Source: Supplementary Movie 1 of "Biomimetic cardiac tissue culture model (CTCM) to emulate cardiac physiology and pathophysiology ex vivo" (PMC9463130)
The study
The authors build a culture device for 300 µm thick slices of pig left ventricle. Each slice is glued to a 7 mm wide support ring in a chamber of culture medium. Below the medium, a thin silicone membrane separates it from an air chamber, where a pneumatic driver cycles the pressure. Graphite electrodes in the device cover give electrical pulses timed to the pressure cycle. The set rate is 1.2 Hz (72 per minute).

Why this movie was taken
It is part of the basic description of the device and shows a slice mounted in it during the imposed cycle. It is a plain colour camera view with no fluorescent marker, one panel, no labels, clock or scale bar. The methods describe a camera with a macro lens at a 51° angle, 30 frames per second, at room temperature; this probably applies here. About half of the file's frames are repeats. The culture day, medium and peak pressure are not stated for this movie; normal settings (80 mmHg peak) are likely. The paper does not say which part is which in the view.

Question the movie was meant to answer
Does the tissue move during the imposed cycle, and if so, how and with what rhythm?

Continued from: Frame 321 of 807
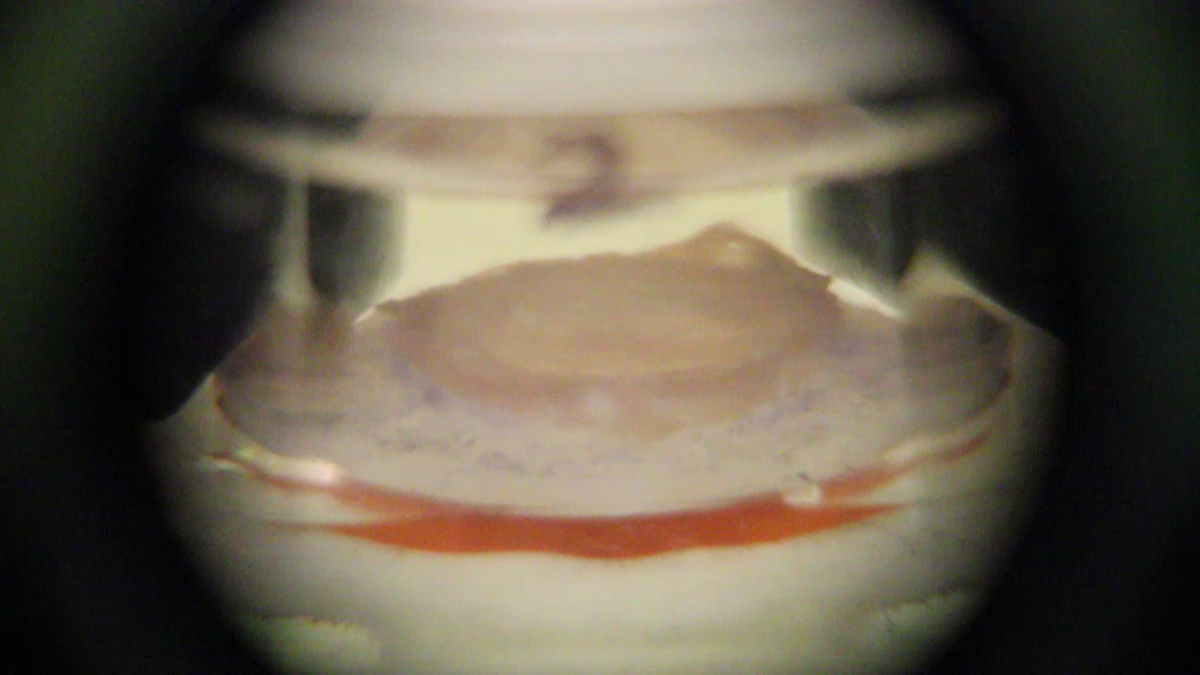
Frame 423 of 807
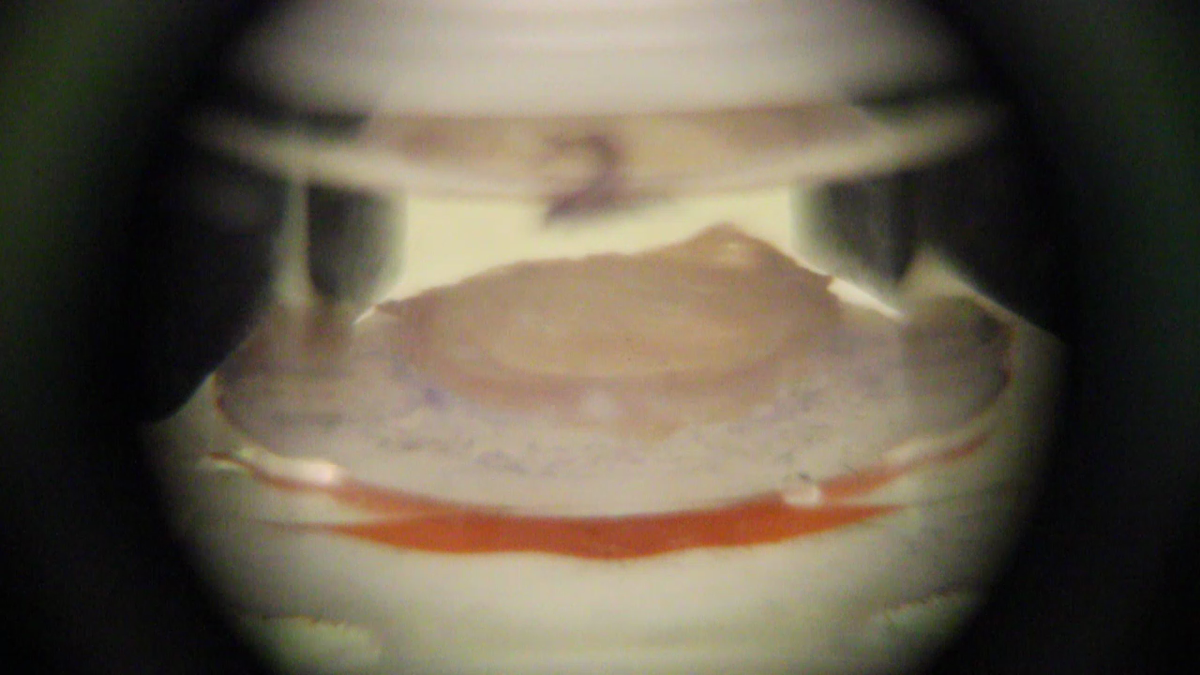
The slice keeps the same rhythm through two further cycles. The centre rises and loses its streaks, drops and becomes streaked about halfway, rises again, then drops just before the end, so it finishes fully in the lowered state. The margin and far peak keep their place against the posts throughout.

The two drops are 50 frames apart, as before, or 0.83 s at 60 frames per second, with the centre up for about three-fifths of each cycle and down for two-fifths. The regular spacing and equal swings are what an external drive should give.

If the raised phase is the loaded one, the cells are stretched for about 0.5 s and released for about 0.33 s, much like filling followed by a shorter systole. In other cultured heart tissue, rhythmic stretch with pacing helps cardiomyocytes keep their sarcomeres and junctions, through load sensing at Z-discs, titin and matrix attachments. This slice is probably receiving such loading, but whether its cells also contract remains unresolved.

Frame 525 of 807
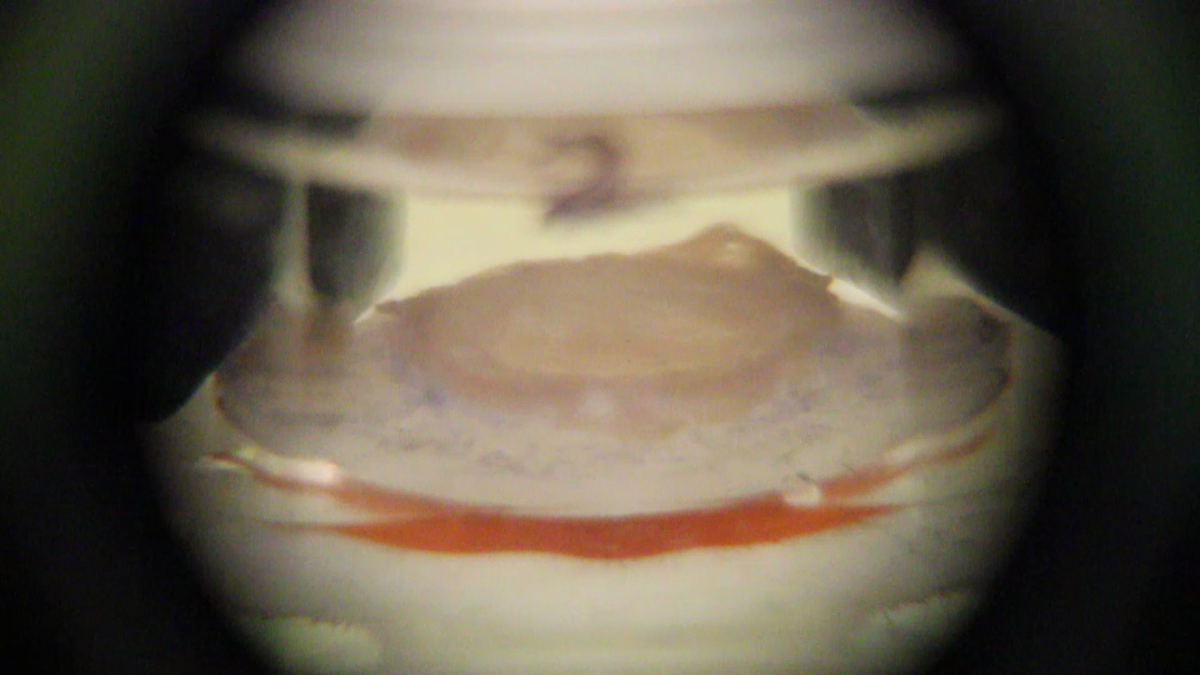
The slice repeats the same two cycles once more: the centre rises early, drops about halfway, rises again and drops shortly before the end, when the pale area is narrowed and streaked. The smooth phases are fully smooth, with no leftover streaked shape. The peak and glued margin hold still against the posts.

The drops remain 50 frames apart, or 0.83 s at 60 frames per second. A rhythm twice as fast is excluded, because each raised phase lasts about 30 frames without a second drop. The rate in seconds still depends on the assumed frame rate, but that assumption gives the set 1.2 Hz to within about 1%.

Such timing shows that the tissue follows the external drive. Pressure would give this in passive muscle, and pacing could lock cardiomyocyte twitches to the same beat, so rhythm alone cannot show active contraction. The raised position has not drifted, which suggests that collagen and titin reach the same stretch each time.

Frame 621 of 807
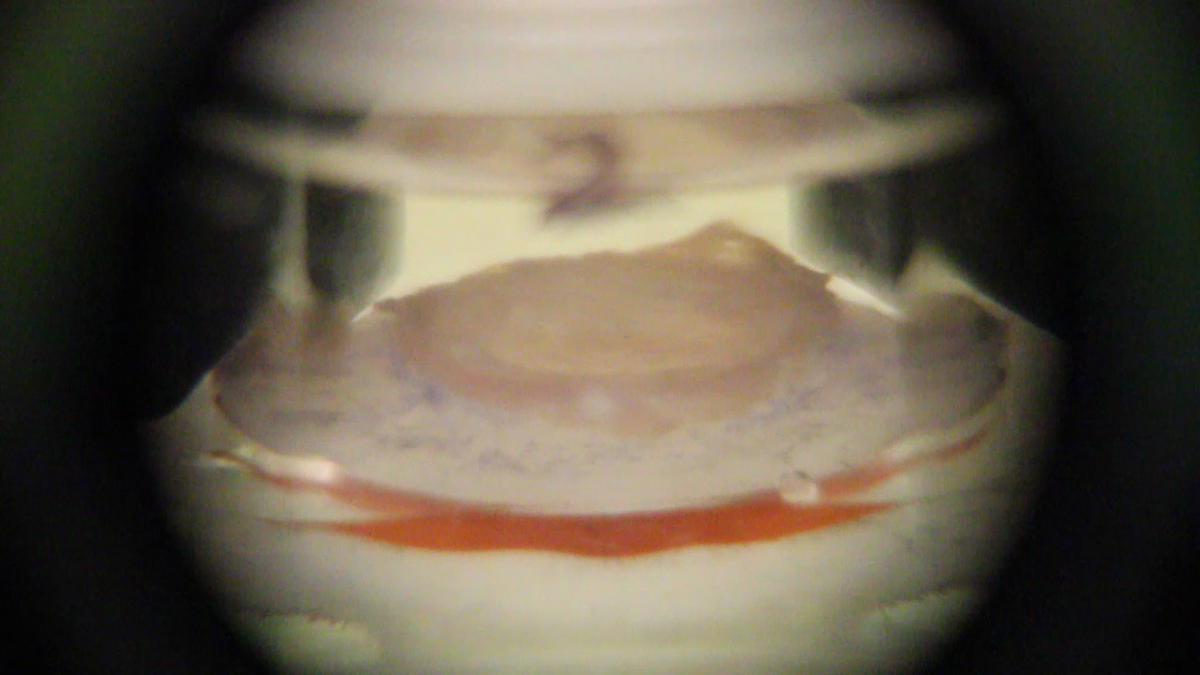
The slice is still flexing only at its centre, with no sign of fatigue or stretching out. The centre rises, drops about halfway, rises, and drops again a few frames before the end; the middle drop is as large as the others. The far peak and glued margin keep their spacing from the posts, and the slight upward shift is shared with the chamber.

The drops stay 50 frames apart. At 60 frames per second, the centre has now dropped 13 times in just over 10 s, each time 0.83 s after the last. Through these cycles the raised position stays constant to about a fiftieth of the swing in the steady part of the recording, with no visible sag or tearing.

Titin and the collagen network therefore probably carry the load within their elastic range; titin's spring segment sets much of the passive stiffness of cardiomyocytes (PMC11040099). Whether paced cardiomyocytes add force remains open; comparing the movement with pacing off or myosin blocked would test that.

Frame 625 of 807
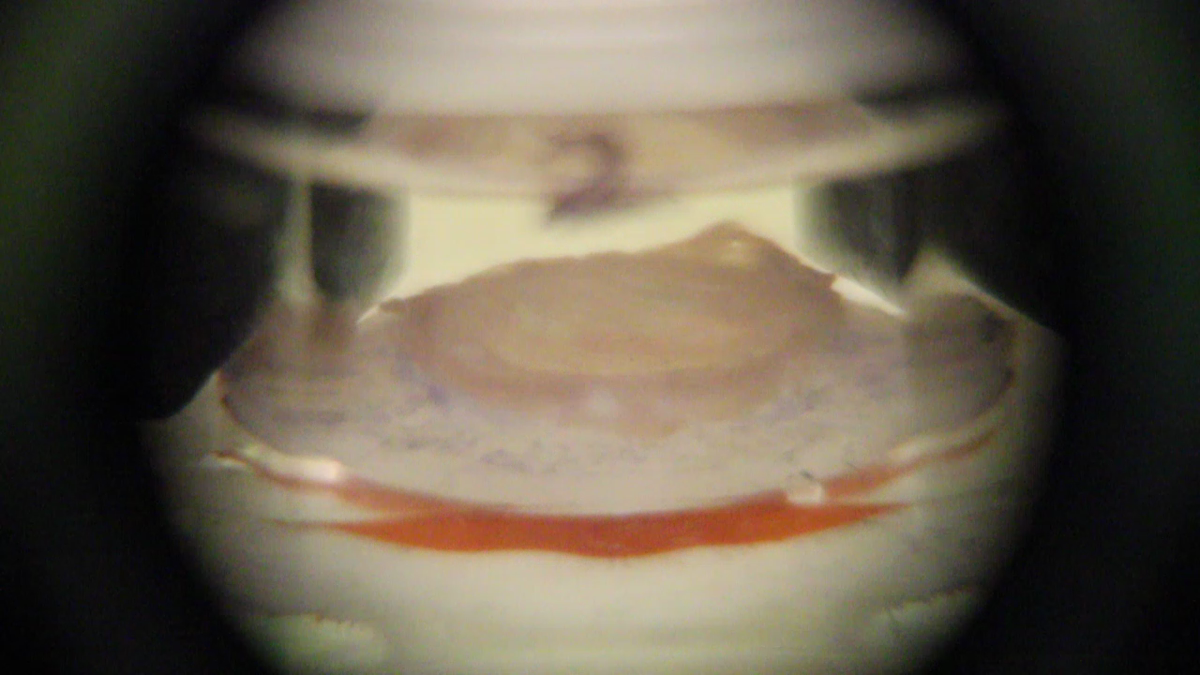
The slice stays in its lowered, streaked shape, with no separate contraction or stretch that can be resolved over these four frames. The streaks look crisper at the end, but the marks on the support sharpen at the same moment, so this is at least partly image sharpness rather than a change in the muscle. The tissue edge, far peak, support and posts also shift sideways together in one small jump, which indicates movement of the chamber or camera; cardiomyocyte shortening should move the tissue relative to its glued rim.

Only about 0.07 s has passed at 60 frames per second, and the centre dropped about seven frames before the interval began, so an unchanged shape fits the middle of the low phase. If pressure lifts the slice, this is the released part of the cycle, when titin and collagen have largely recoiled. Paced cardiomyocytes could be shortening or holding tension here, as in systole, but so short a step cannot show it.

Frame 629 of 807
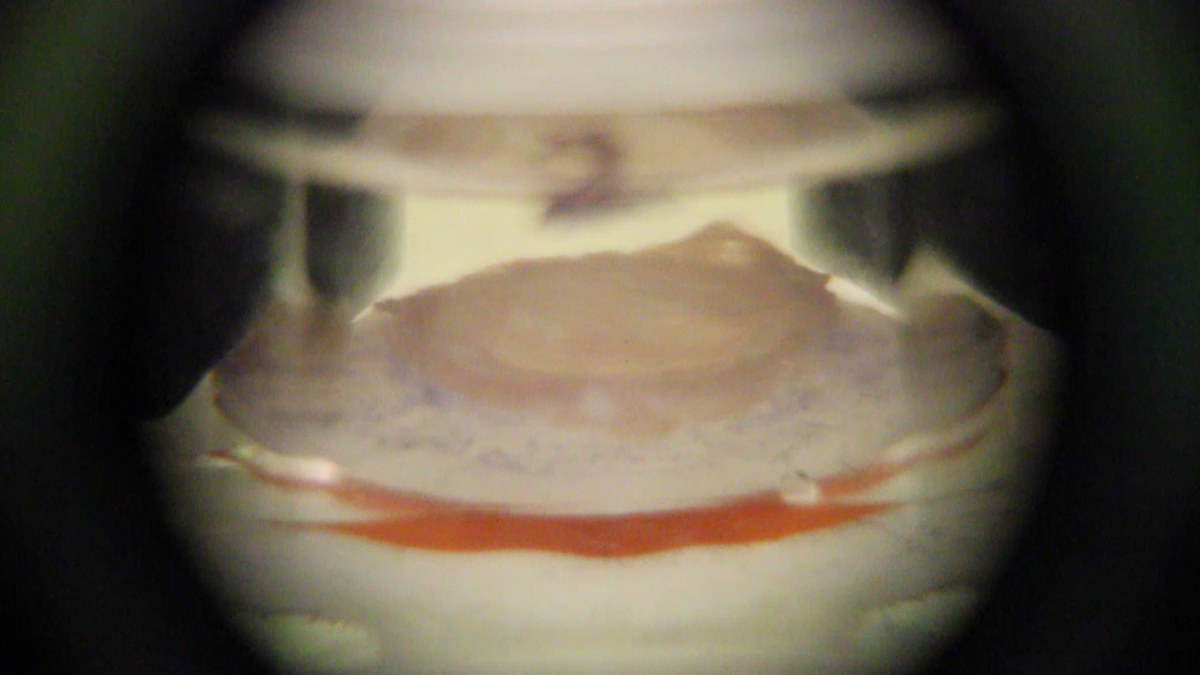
The slice remains in its lowered, streaked shape, and the rise has not yet begun. The oblique streaks and the narrowed pale area persist to the end of these four frames, and the small sideways shift is shared by the margin, far peak, support and posts. Any softening of single frames is no larger than the variation in image sharpness.

This is about 11 to 15 frames after the drop, in a low phase that has lasted close to 20 frames in earlier cycles, so the next rise should be near. The centre's slow extra sinking, seen in earlier low phases, would change the shape too little to be certain over 0.07 s.

If the low state is the released one, little pressure is now stretching titin and collagen. A twitch set off near the drop would still be under way at this delay, since myosin-driven force takes time to build and fade, but nothing in this step reports it.

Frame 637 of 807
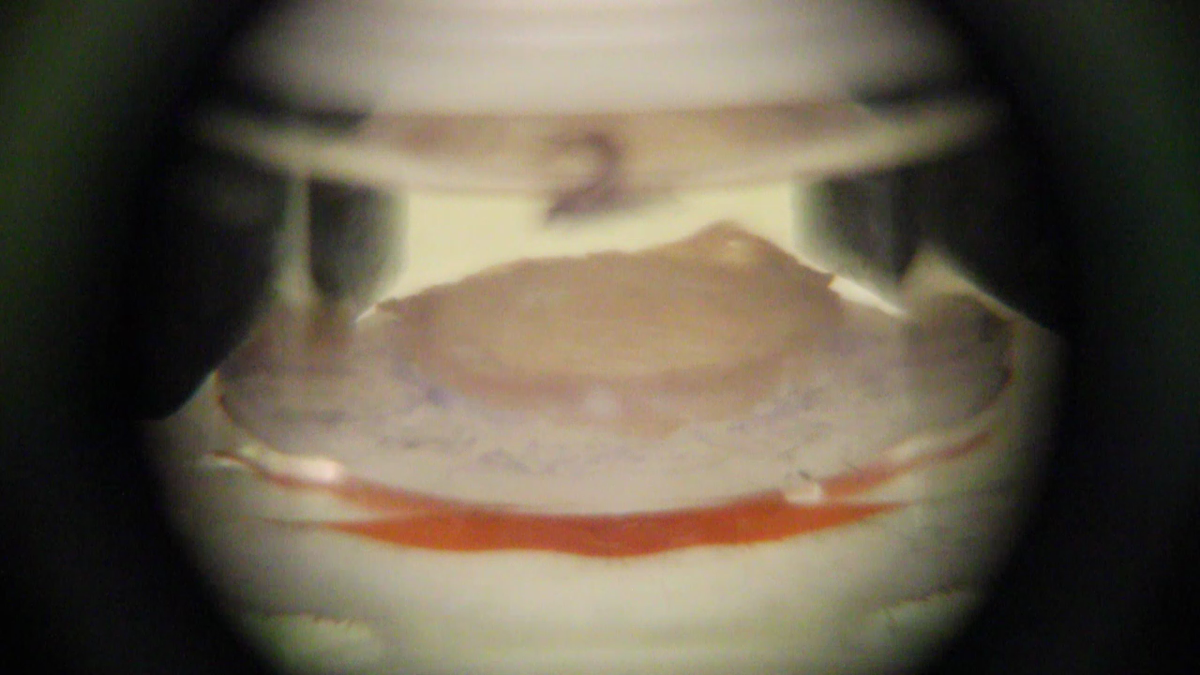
The slice's centre rises out of its lowered, streaked shape and settles into the smoother one. The low shape holds for about half of the interval, with a bounded pale oval; then within two or three frames the face becomes broad and even and the marks on it move away from the near rim. The far peak and glued margin keep their shape, and the small sideways shift is shared with the support and posts, so the rim shows no inward pull.

The switch takes about 0.03 to 0.05 s at 60 frames per second and ends a low phase of about 20 frames, or 0.33 s. Calcium removal and detachment of myosin would probably let a twitch fade more slowly, above all at room temperature, so relaxation alone is an unlikely cause. A step rise in pressure lifting the centre and stretching titin and collagen fits better, and the cover's rim lifts with it. Cardiomyocytes may also be relaxing at this time, but the pressure step would hide it.

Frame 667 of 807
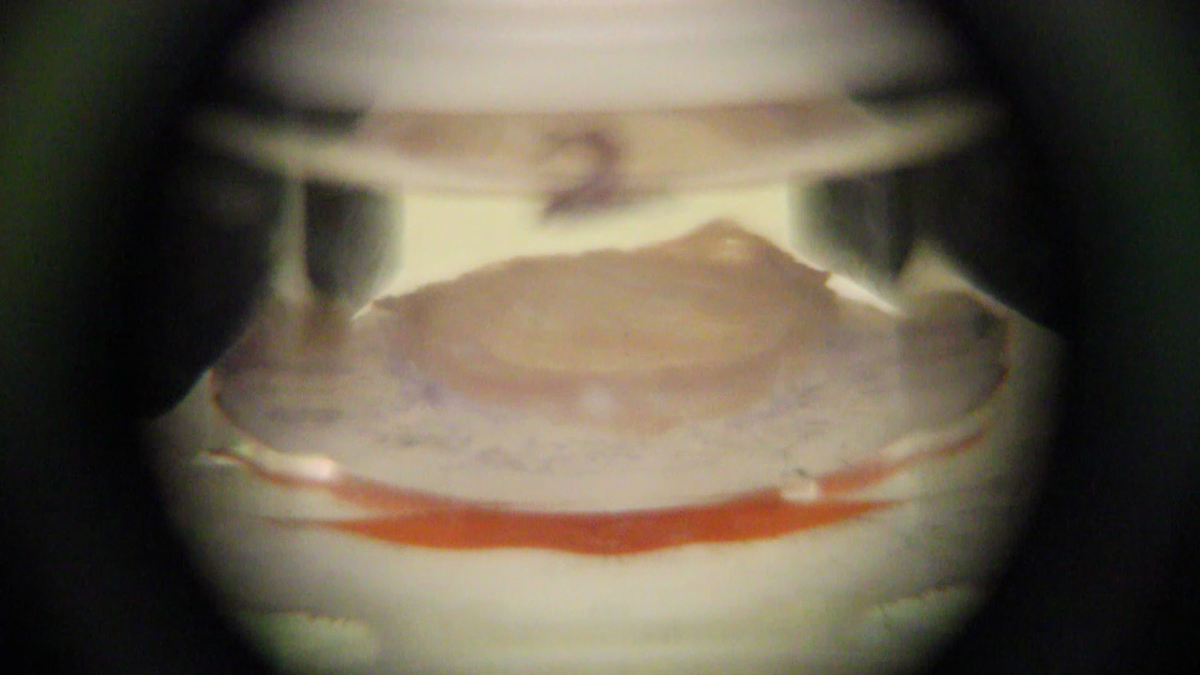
The slice's centre has dropped again, after staying raised and smooth for most of the interval. The face remains broad and even until about three frames before the end. Then its marks shift toward the near rim, the pale area narrows and oblique streaks return, while the far peak and glued margin keep their spacing from the posts. Marks on the support also look slightly crisper at the end, but sharpness would not move the tissue marks or narrow the pale area.

This drop comes 50 frames after the last one, which preceded frame 621 by about seven frames. At 60 frames per second that is 0.83 s, the set cycle. The raised phase before it lasted about 30 frames, or 0.5 s, and showed no movement of its own.

If the raised state is the loaded one, titin and collagen have just been held stretched for that time and are now recoiling as pressure falls. Paced cardiomyocytes could add a pull that flattens the centre, but the step is too abrupt and large to reveal it.

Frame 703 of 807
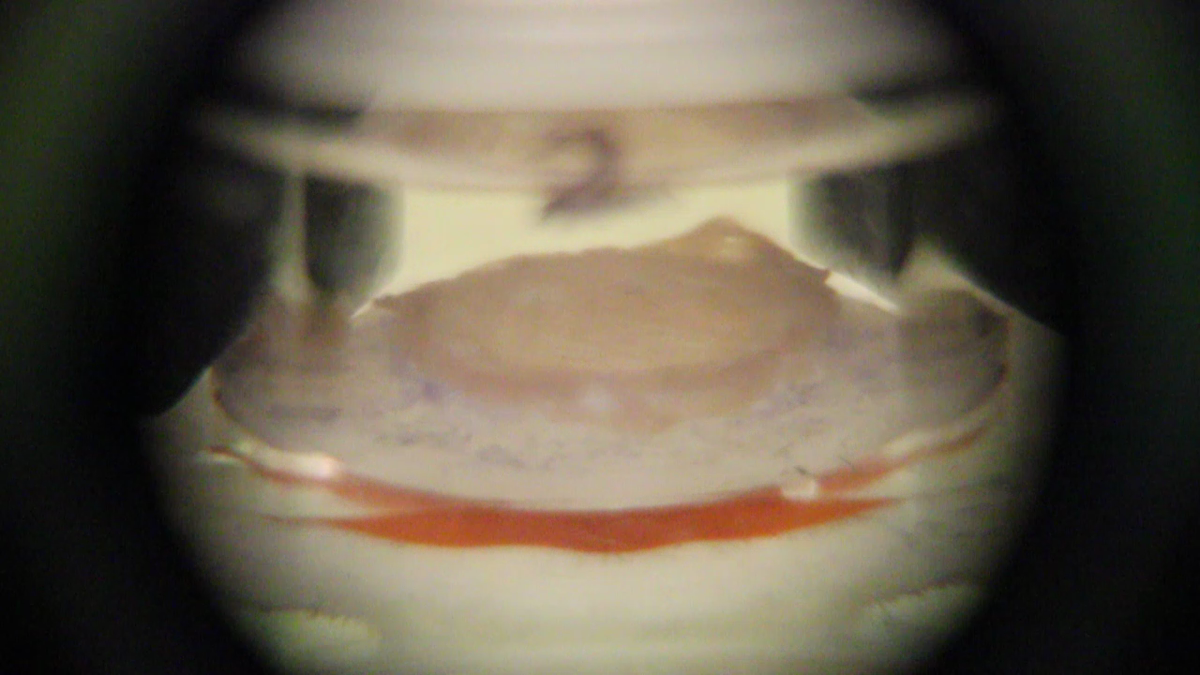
The slice's centre stays lowered for most of the first half of the interval, then rises to the smoother shape and stays there. The oblique streaks and narrowed pale oval persist for about 17 frames, then give way within two or three frames to a broader, more even face. The far peak and glued margin stay fixed, so there is still no inward pull by shortening muscle.

Counting from its onset just before frame 667, the low phase lasts 20 frames, or 0.33 s at 60 frames per second, two-fifths of the set cycle. This rise comes 50 frames after the previous one, again 0.83 s. The low phase is about as long as systole at this heart rate, and the raised phase about as long as diastole.

That fits a device that stretches the slice in a filling-like phase and releases it in a systole-like phase, although the movie does not mark when the pulses come. A paced twitch could last about as long as the low phase, so active force in it remains possible and unproven.

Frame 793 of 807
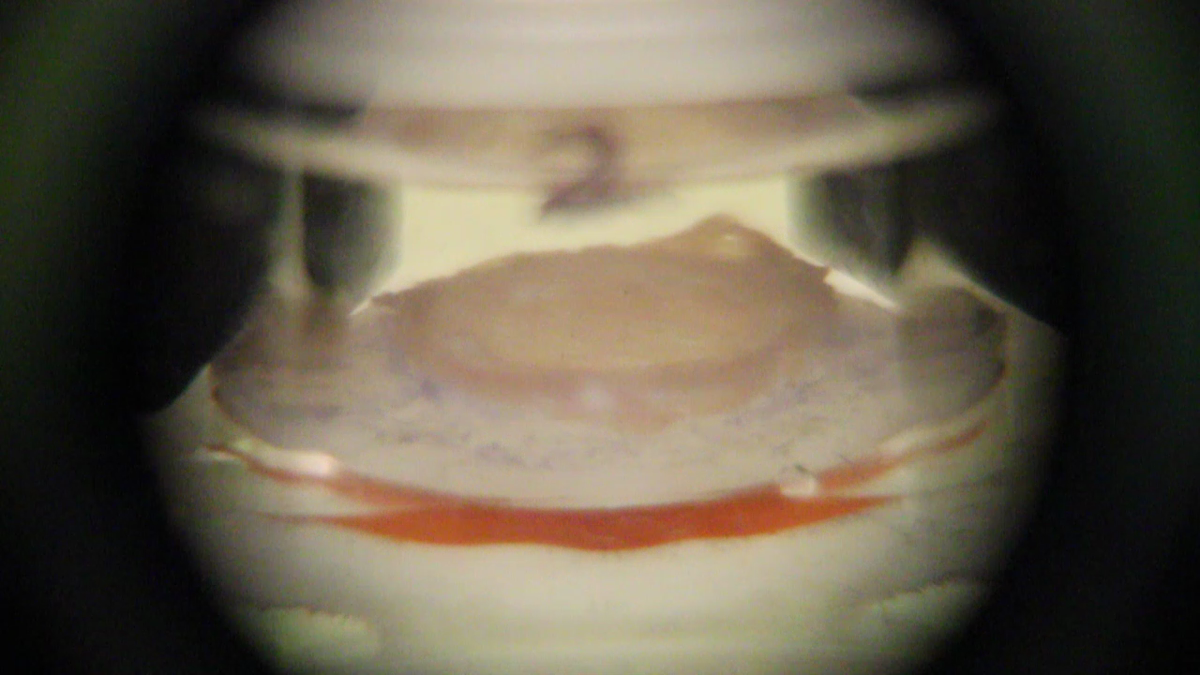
The slice goes through two more full cycles and ends in its raised, smoother shape, probably the loaded one. Its centre drops about 11 frames into the interval, stays low for 20 frames, rises for 30, drops again for 20, and is up once more at the end. The two drops are equally large. The far peak and glued margin keep their spacing from the posts throughout.

The drops are 50 frames apart, and so are the rises, which gives 0.83 s at 60 frames per second, the set cycle.

So the tissue does move, at its centre and at 1.2 Hz on that timing, by switching between a raised and a lowered position. Cyclic pressure from below, stretching titin and collagen that then recoil, is the simplest cause. Paced cardiomyocytes may be contracting in step, most plausibly during the lowered, systole-like phase, but this view cannot separate their force from the change in load.

